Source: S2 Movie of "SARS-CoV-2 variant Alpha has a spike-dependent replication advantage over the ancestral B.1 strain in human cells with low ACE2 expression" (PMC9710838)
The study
The authors compare the Alpha variant of SARS-CoV-2 (lineage B.1.1.7) with an earlier B.1 strain carrying the spike D614G mutation, measuring growth, cell entry and host responses in cell lines, primary human airway cultures, organoids and dwarf hamsters.

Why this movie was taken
It is part of the basic comparison of the viruses in immortalized cell lines. Vero E6 cells were infected for 1 hour at a multiplicity of infection of 0.001, the inoculum was replaced by full medium, and the cells were imaged live on a Zeiss LSM800 microscope every 30 min for about 72 h. Three panels side by side, labelled in the frames: B.1 (left), B.1.1.7/v1 (middle) and B.1.1.7/v2 (right); v1 and v2 are two different Alpha isolates. The images are greyscale, with no fluorescent marker described. The printed clock gives hours postinfection (hpi), from 0 to 72. No scale bar is given. There is no uninfected panel.

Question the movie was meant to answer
Does visible virus-induced cell damage (cytopathogenic effect) appear in each culture, when, and how do the three viruses compare?

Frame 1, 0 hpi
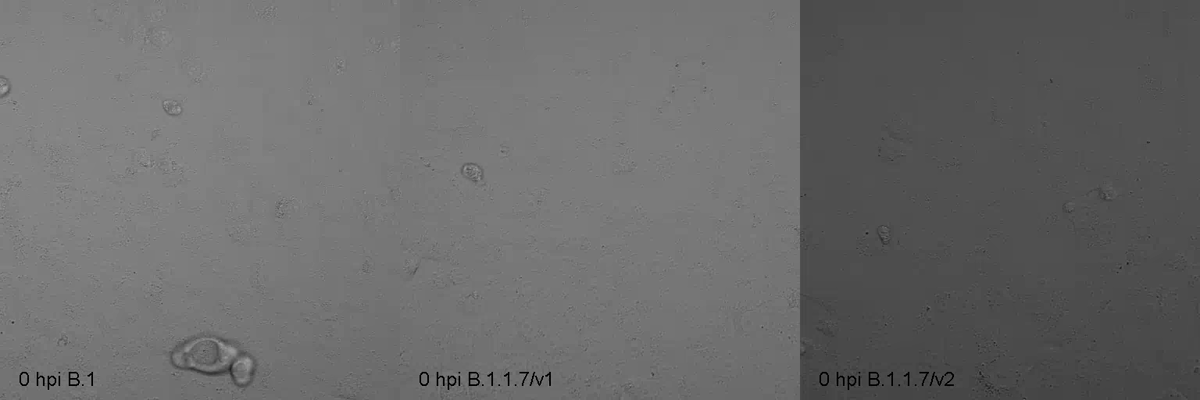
Vero E6 cells, an epithelial line from African green monkey kidney, form a thin, adherent sheet here and are about to show how fast each virus can spread through and destroy it. Vero lines carry ample ACE2, the receptor for the viral spike, but little TMPRSS2, so SARS-CoV-2 is known to enter them mostly through endosomes, where cathepsins activate spike. They also cannot make type I interferon, which removes one brake on spread. At a multiplicity of 0.001, only about one cell in a thousand should receive virus at first, so widespread damage would require several rounds of replication, release and reinfection.

At 0 hpi all three cultures look like intact, probably confluent layers: the cells lie so flat that their borders barely show, and faint granular patches probably mark organelles around the nuclei. The few rounded, refractile cells, including a large one with a big internal compartment beside a smaller one in the B.1 culture, are probably loosely attached, dying or dividing cells. They cannot reasonably be blamed on virus this early, and they set the background for later cell rounding. The B.1.1.7/v2 panel is darker and lower in contrast, so early damage may be harder to recognise there.

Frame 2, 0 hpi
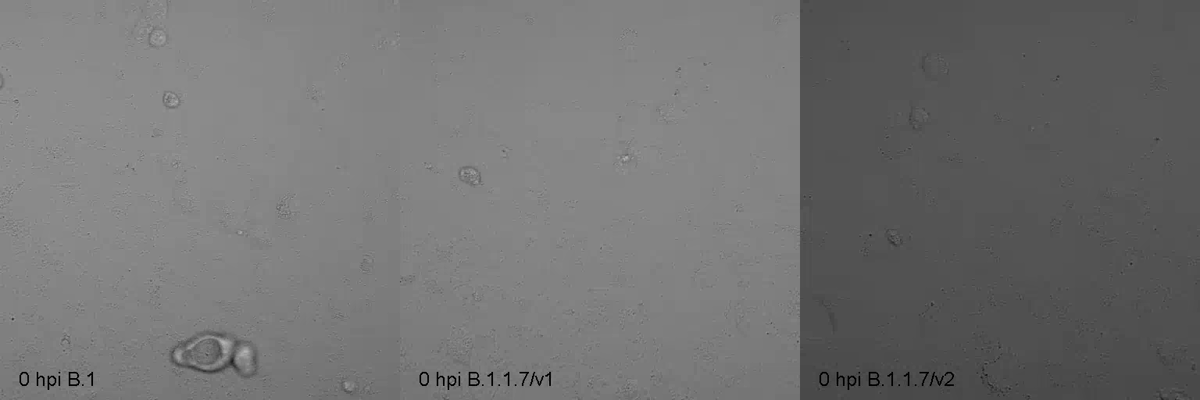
The three sheets remain intact, with only scattered cells changing shape, as expected from ordinary turnover in a living Vero layer rather than viral damage. In the B.1 culture, a cell that was a faint granular patch has drawn up into a distinct sphere in place, and another rounded cell appears near the large refractile one, which is unchanged. In the v2 culture two rounded cells come into view while two others, seen earlier elsewhere, are no longer visible.

Rounding in place probably reflects entry into mitosis, when cells loosen their adhesions and stiffen their actin cortex, but no division is visible; dying or drifting cells could look the same. The cells that vanished may have flattened again or floated away. The clock still reads 0 hpi, and a SARS-CoV-2 replication cycle is known to take several hours, so any infected cells should still be at entry or early RNA synthesis. No difference between the viruses can be read yet.

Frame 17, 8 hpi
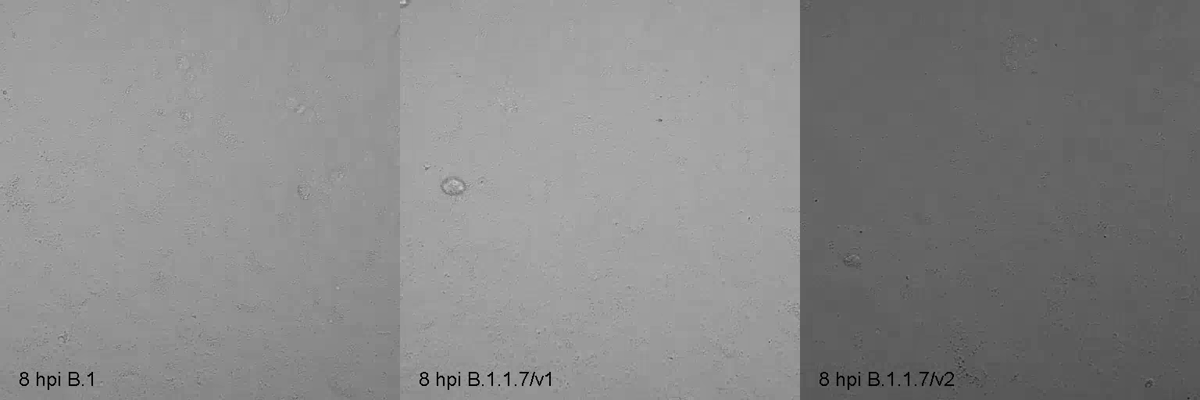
All three layers still hold together at 8 hpi, with no spreading rounding, gaps or detachment, so none of the viruses has yet caused visible damage. What changes is ordinary turnover, and v2 shows it most clearly: one of its rounded cells becomes a touching pair of smaller spheres within half an hour, by 1 hpi, and both are gone half an hour later. That sequence is what a division followed by respreading should look like. A similar pair beside the long-lived rounded cell in v1 is present at 3 hpi and gone by 4 hpi, and single round cells come and go in v1 and v2 up to 7 hpi, though detachment of some is possible.

One cell in v1 and one in v2 stay rounded throughout, far too long for normal mitosis, and are probably poorly attached or dying. The large refractile cell in B.1 drifts out of view by 5 hpi while its neighbours stay put, confirming loose attachment.

In other work, SARS-CoV-2 progeny are already leaving Vero E6 cells at about this age, and release reaches its plateau by about 14 h (PMC7654748). First-round infected cells may therefore be releasing virus now, but at this multiplicity the fields may contain few or none.

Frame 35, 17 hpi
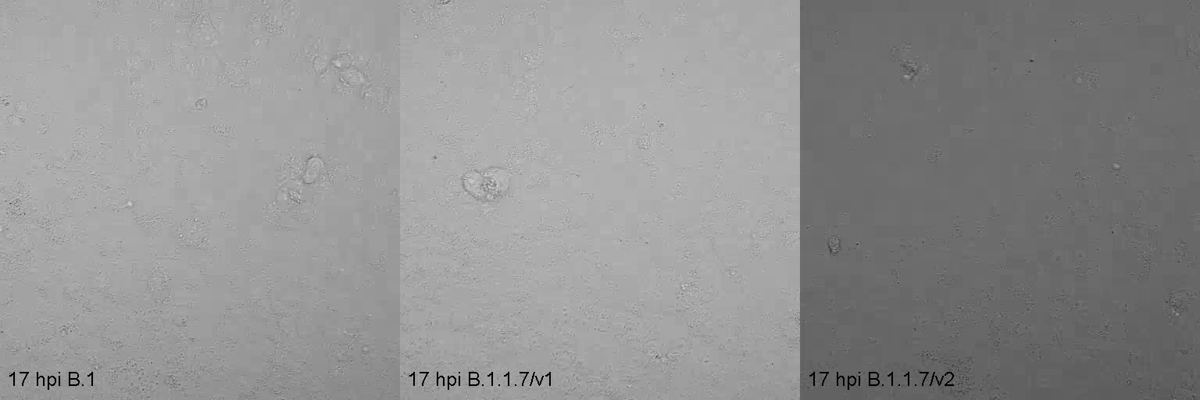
The layers keep renewing themselves while staying continuous, and the most striking changes in B.1 up to 17 hpi look more like cell division than viral damage. In the upper part of the B.1 sheet a cell gathers into a broad ring with a bar across its middle at 16 hpi, possibly a metaphase plate, and by 17 hpi two lobes lie in its place. Lower down, a pair of clear lobes joined at a waist appears within half an hour at 17 hpi, as two daughters would, beside a small granular body that has been there since the start. Blebbing of dying cells, where membrane lifts off the actin cortex and fills with fluid, could look similar at one moment, and chromosomes are not resolved, so this reading stays probable rather than certain.

The long-rounded v1 cell is different: it grows lobes from about 12 hpi and is multi-lobed by 17 hpi, far too slowly for mitosis, which strengthens the dying-cell reading. Its rounding began too early to blame on virus. V2 shows only a few small rounded cells, one of them persistent and another new by 17 hpi. No culture shows cytopathic effect, so the viruses cannot be ranked.

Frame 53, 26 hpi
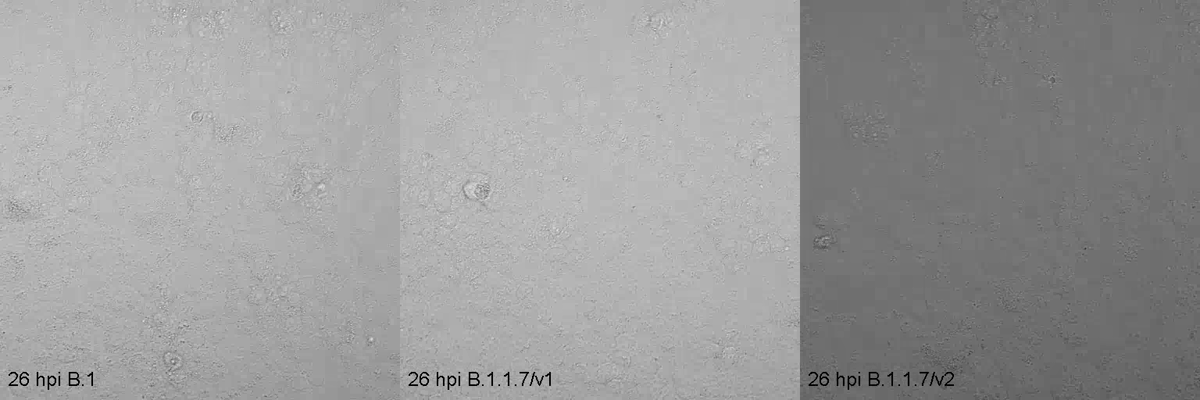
The three layers stay continuous to 26 hpi, but they become rougher, and granular, slightly raised patches multiply, most clearly in B.1 and v1. In B.1 both pairs of clear lobes sink back into the sheet by about 18 hpi, roughly an hour after they appeared, which fits daughter cells respreading after division. A granular rosette remains around the old rounded body, while new patches and a few rounded cells appear elsewhere by 24 to 26 hpi. V2 gains fainter patches over the same hours.

The patches could mark infected cells starting to lose adhesion and fill with vacuoles as viral replication remodels their membranes. Crowding in a still-growing sheet, or a small focus shift, could give similar texture, so this is not yet clear cytopathic effect.

The long-rounded v1 cell gradually merges most of its lobes into one sphere with a clear crescent, consistent with a swollen, dying cell. No ranking of the viruses is justified.

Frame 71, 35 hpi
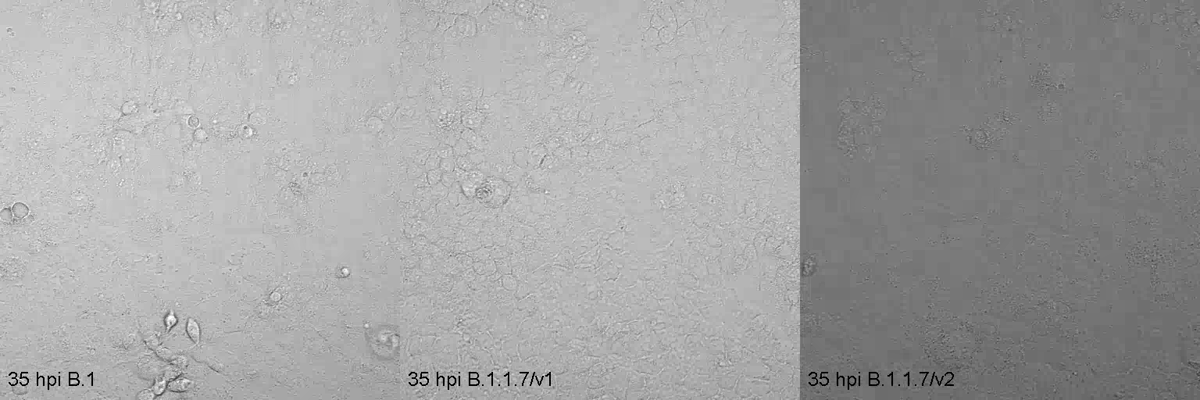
B.1 now shows the first convincing cytopathic effect: cells lose their grip on the substrate and on one another at several separate sites. At the lowest granular patch, cells retract from 27 to 30 hpi, bright round cells stand out by 33 hpi, and by 35 hpi spindle-shaped cells remain joined by thin strands, probably retraction fibres left at old adhesions. Another site contracts around a dark, probably dying cell at 29 to 32 hpi. The scattered sites fit local reinfection after several replication cycles. Some earlier patches thus did precede damage, although the one right of centre stays granular.

In v1, polygonal cell borders emerge near the long-rounded cell by about 29 hpi and spread across much of the field by 35 hpi, with little rounding. Cells may be contracting and thickening at their edges early in infection, but slow focus drift is possible. V2 shows only faint patches and a few rounded cells. B.1 leads visibly, in one field per virus, with v2 hard to judge at low contrast.

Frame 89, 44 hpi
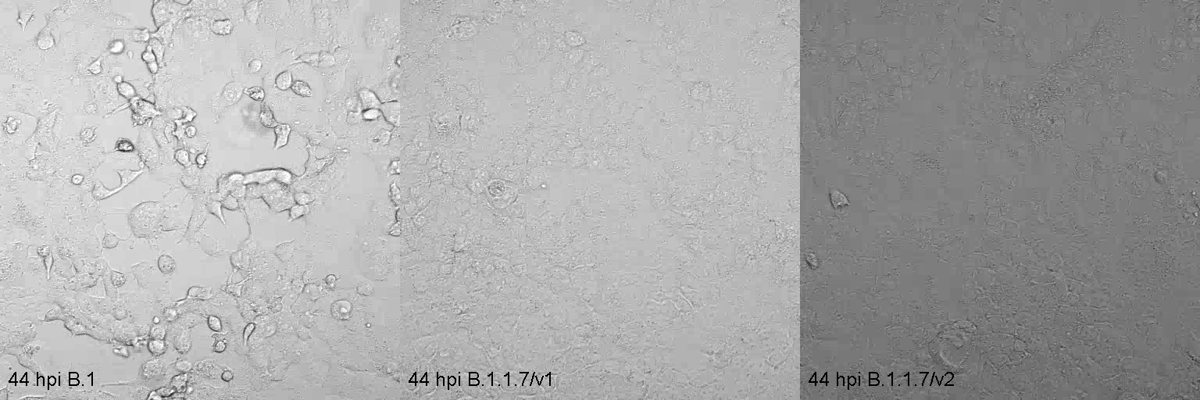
The B.1 layer now breaks apart across the whole field, as damage moves from separate foci to failure of the sheet. Up to 38 hpi, rounding stays near the earlier sites. In the upper group one granular patch then pulls in as a single unit, gaining a sharp outline by 39 hpi and lifting out of focus between 41 and 42 hpi. By 41 to 44 hpi clear gaps open between refractile bodies, and rounded cells appear almost everywhere. This acceleration fits a later replication round striking many neighbours at once. As infected cells lose adhesion, actomyosin tension probably pulls survivors into the cords and stretched strands bordering the gaps. One broad, granular body with a smooth edge stays flat; it and the patch that lifted could be syncytia formed by spike-driven fusion or adherent clusters, as nuclei are not resolved.

V1 remains continuous, and its polygonal borders persist to 44 hpi with little change and almost no rounding. V2 grows rougher in the same way while also staying whole, so sharper borders alone do not mean early infection; sheet thickening or focus explains them as well. V2 also gains a rounded cell and a coarse, lobed patch near its lower edge, possibly a first focus. B.1's lead is now clear in these fields.

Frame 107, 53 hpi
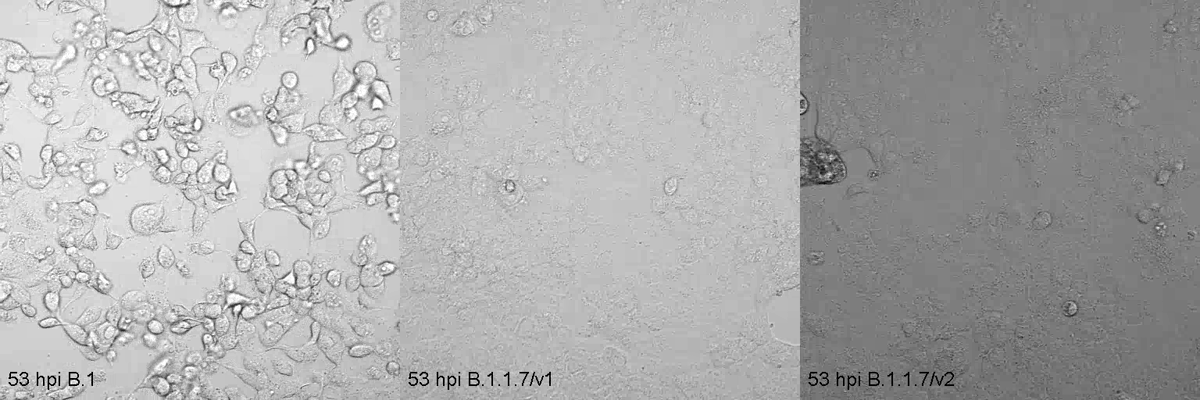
The B.1 culture moves from a torn sheet to near-total loss of cell-to-cell order, as most remaining cells retract or round up. The cord bordering the central gap contracts into a compact mass by 45 hpi, probably once its anchorage gives way under actomyosin tension, and its cells then bulge into spheres. The lower sheet, still partly continuous at 47 hpi, breaks into rounded and spindle-shaped cells by 53 hpi. Many stay tethered, so loss of adhesion is running ahead of full detachment. The broad granular body remains attached, its syncytial nature unresolved.

Both Alpha sheets now tear locally for the first time, some 17 h after B.1's first clear foci. In v2, a flat granular area at the left edge draws in its margins at 50 hpi, still anchored by thin strands, and thickens into a dark mass within about two hours. It contracts in place as one unit, which suggests fused or tightly joined cells losing their grip on the substrate. Scattered rounded cells also accumulate, while the lower lobed patch fades and so was probably not a first focus. In v1, a smooth-rimmed gap opens at the right edge from 51 hpi, although the rest of the sheet holds. The long-rounded v1 cell condenses to a small dense body within a paler outline, probably a dying remnant.

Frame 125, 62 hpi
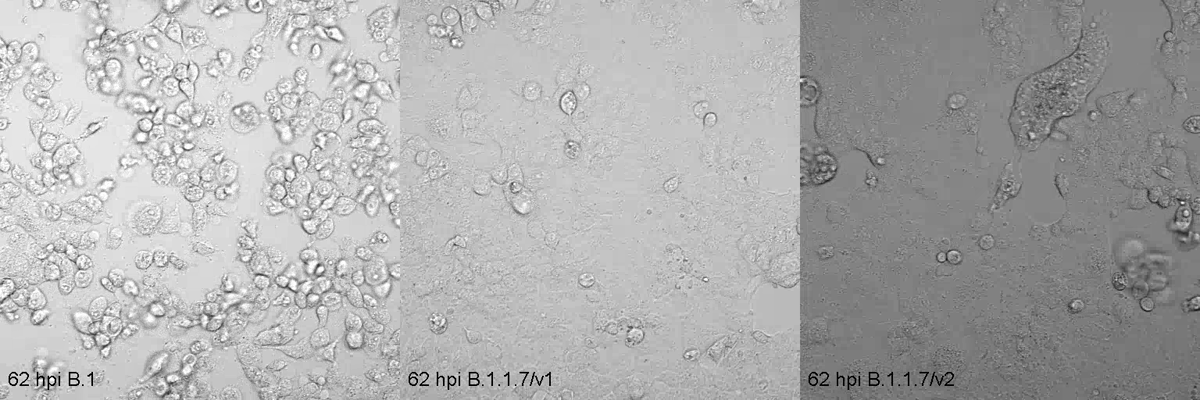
Damage now spreads through both Alpha cultures, while B.1 is close to its end state. In v2, broad granular areas pull in as single units: one near the right edge gains a sharp outline by 57 to 58 hpi, compacts by 60 hpi, and is replaced by a blurred, lobed cluster at 62 hpi, probably the same mass lifting off. A second has been visible as a flat granular patch along the same line since about 39 hpi; it retracts abruptly, within about half an hour near 61 hpi, leaving bare substrate and stretched cells. These cells were thus probably altered for some 20 h before their adhesion failed. The lack of internal borders suggests syncytia, fused by spike and collapsing when adhesion fails, but nuclei are unresolved and tightly joined sheets could contract similarly. A B.1 patch contracted and lifted in the same way at 39 to 42 hpi, so this behaviour is not confined to v2.

V1 loses mainly single cells, which round or swell at scattered sites from about 56 hpi while most of the sheet holds. Its right-edge gap stays open, and a granular mass with a smooth margin draws up beside it by 60 hpi. Remaining B.1 spindles mostly become clustered spheres, many still attached. V2 looks more damaged than v1, but one field each cannot establish a difference between isolates.

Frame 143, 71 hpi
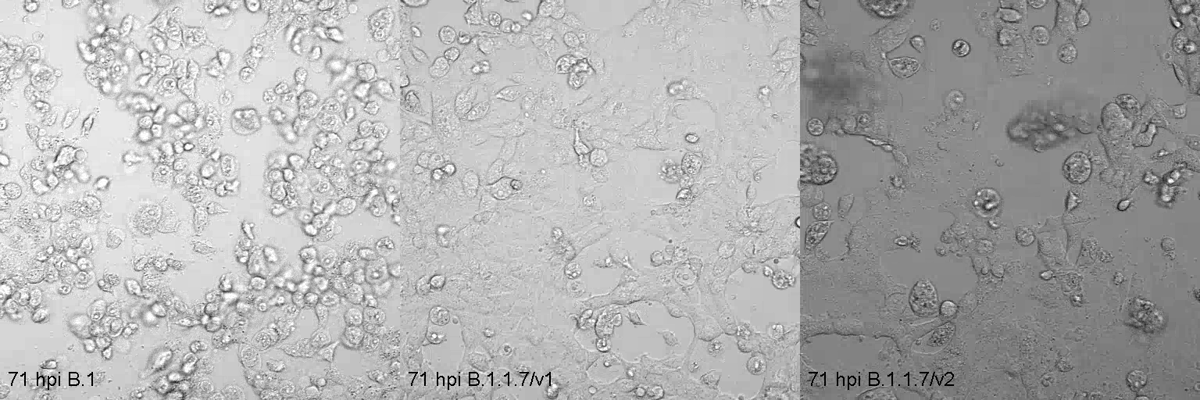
Both Alpha sheets now begin to fail as sheets, with v1 catching up. In v1, a new gap tears open in the lower sheet by 66 hpi beside contracting cells, others follow by 68 hpi, and together with the older right-edge gap they widen by 71 hpi, edged by stretched cells, probably as a late replication round weakens many neighbours together. Two v1 cells swell for several hours from about 64 to 66 hpi, one with a strongly vacuolated interior, and near 70 to 71 hpi both lose their round outlines, leaving lobed clusters in place. Rupture or collapse therefore fits better than detachment.

In v2, the large retracted body rounds into a smooth-edged oval by 63 hpi, thickens and becomes vacuolated or blebbed, then lifts out of focus at about 67 hpi while apparently tethered to the sheet. It moves as one unit without clear internal borders, which favours a syncytium, though nuclei remain unresolved. Nearby cells balloon, and new gaps open lower in the sheet. The blurred cluster near the right edge settles nearby and stays in the field.

B.1 changes little, being nearly spent, with many spheres still attached. All three cultures thus show cytopathic effect. Comparable areas of strongly disturbed sheet arrive about 15 to 21 h later in v2 and 21 to 25 h later in v1 than in B.1, in one field each and without an uninfected control.

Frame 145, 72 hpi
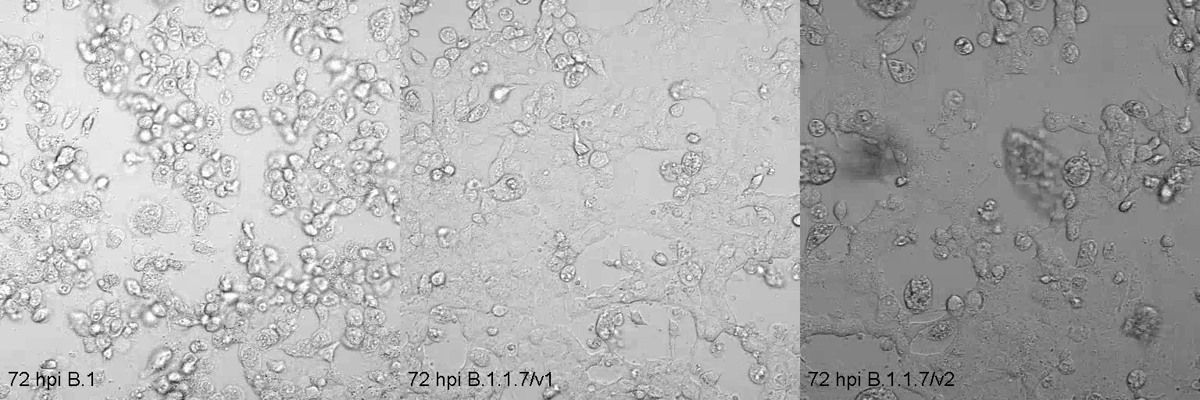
The Alpha cultures are still losing cells as the movie ends, and v2 shows one death directly. A swollen, vacuolated v2 cell loses its smooth, round outline within half an hour, leaving a small cluster of refractile bodies in the same place. Such sudden collapse fits rupture of an overstretched plasma membrane, probably the lytic end of ballooning, though the death pathway cannot be read here. Two out-of-focus v2 masses, lifted above the sheet, shift separately; the larger swings round beside a rounded cell and may still be tethered.

In v1, a flat cell in the upper sheet draws up into a bright teardrop, and a few more cells round up around persistent gaps, but much of the sheet still holds. B.1 barely changes, with few spread cells left to be damaged.

All three viruses therefore cause visible damage, with B.1 ahead of v2 by somewhat less than a day and of v1 by about a day. The lag could reflect slower entry, replication or spread, or a difference in effective dose; morphology alone cannot separate these.

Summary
Vero E6 cells form a flat sheet held together by adhesion to the substrate and to each other. With about one cell in a thousand infected at first, widespread damage should need several rounds of viral replication and reinfection. All three sheets stayed continuous through 26 hpi, with brief rounding that included at least one visible division (v2, 1 hpi) and other probable ones, and a few long-rounded cells present from the start that cannot be blamed on virus.

B.1-infected cells then retracted and rounded at separate foci by 33 to 35 hpi. Gaps opened across the sheet from 39 to 44 hpi, and most cells had rounded or retracted by 53 hpi. Many of these cells remained attached to 72 hpi.

The Alpha cultures held longer and then failed more slowly. In v2, a granular area contracted as a unit at 50 to 52 hpi and two more did so between about 57 and 62 hpi. In v1, a first gap opened at the field edge from 51 hpi, single cells rounded or swelled from about 56 hpi, and further gaps opened and widened from 66 to 71 hpi. Both still kept areas of spread cells at 72 hpi. Adhesion loss, cell tension and swelling probably combined to break the sheets.

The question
Cytopathic effect appears in all three cultures, first in B.1 (clear by 33 to 35 hpi) and about 17 h later in the Alpha isolates, where it is local from 50 to 51 hpi. At matched areas of strongly disturbed sheet, v2 trails B.1 by about 15 to 21 h and v1 by 21 to 25 h. At 62 hpi B.1 is almost wholly rounded while v1 and v2 are only partly damaged.

The movie answers presence, timing and order clearly for these fields. The study's companion movie at a tenfold higher dose repeats the order: B.1 rounds from about 31 to 33 hpi and both Alpha isolates from the mid to late 40s. There v1 and v2 progress almost together, so v2's lead over v1 here is not a consistent difference. Limits remain: one field per virus and dose, no uninfected panel, no virus measurement, and v2's low contrast here could hide early damage. The cause of the lag is not established.

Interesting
1. Granular areas contract as units without clear internal borders, three times in v2 and once in B.1 (39 to 42 hpi). One v2 area was a visible flat patch for some 20 h before it retracted within about half an hour. This could mean spike-driven fusion into syncytia; moderate to low confidence, because nuclei are unresolved and joined sheets could look alike. Test with nuclear and membrane labels, mixed two-colour cells and a fusion inhibitor, across all three viruses.

2. Many B.1 cells round by 53 hpi yet stay attached to 72 hpi. The persistence is clear; its meaning is not. Rounding may precede death by many hours, perhaps while cells still release virus. Test with live membrane-integrity and caspase dyes plus timed virus titres.

3. Alpha damage starts later and also spreads more slowly. Disturbed area grows from 10 to 30 percent in about 4 h in B.1 but about 9 to 10 h in v2 here and in both Alpha cultures at the higher dose, which a lower starting dose alone would not easily explain. Slower replication or cell-to-cell spread is possible, but so are differences between stocks: in other work a single spike change near the furin site, selected in Vero E6 cells, altered plaque size (PMC7654748), and Alpha's change at spike position 681 increases furin cleavage and fusion (PMC8617502). Moderate confidence. Test by sequencing the stocks and scoring replicate fields with mock controls, matched doses and timed titres.

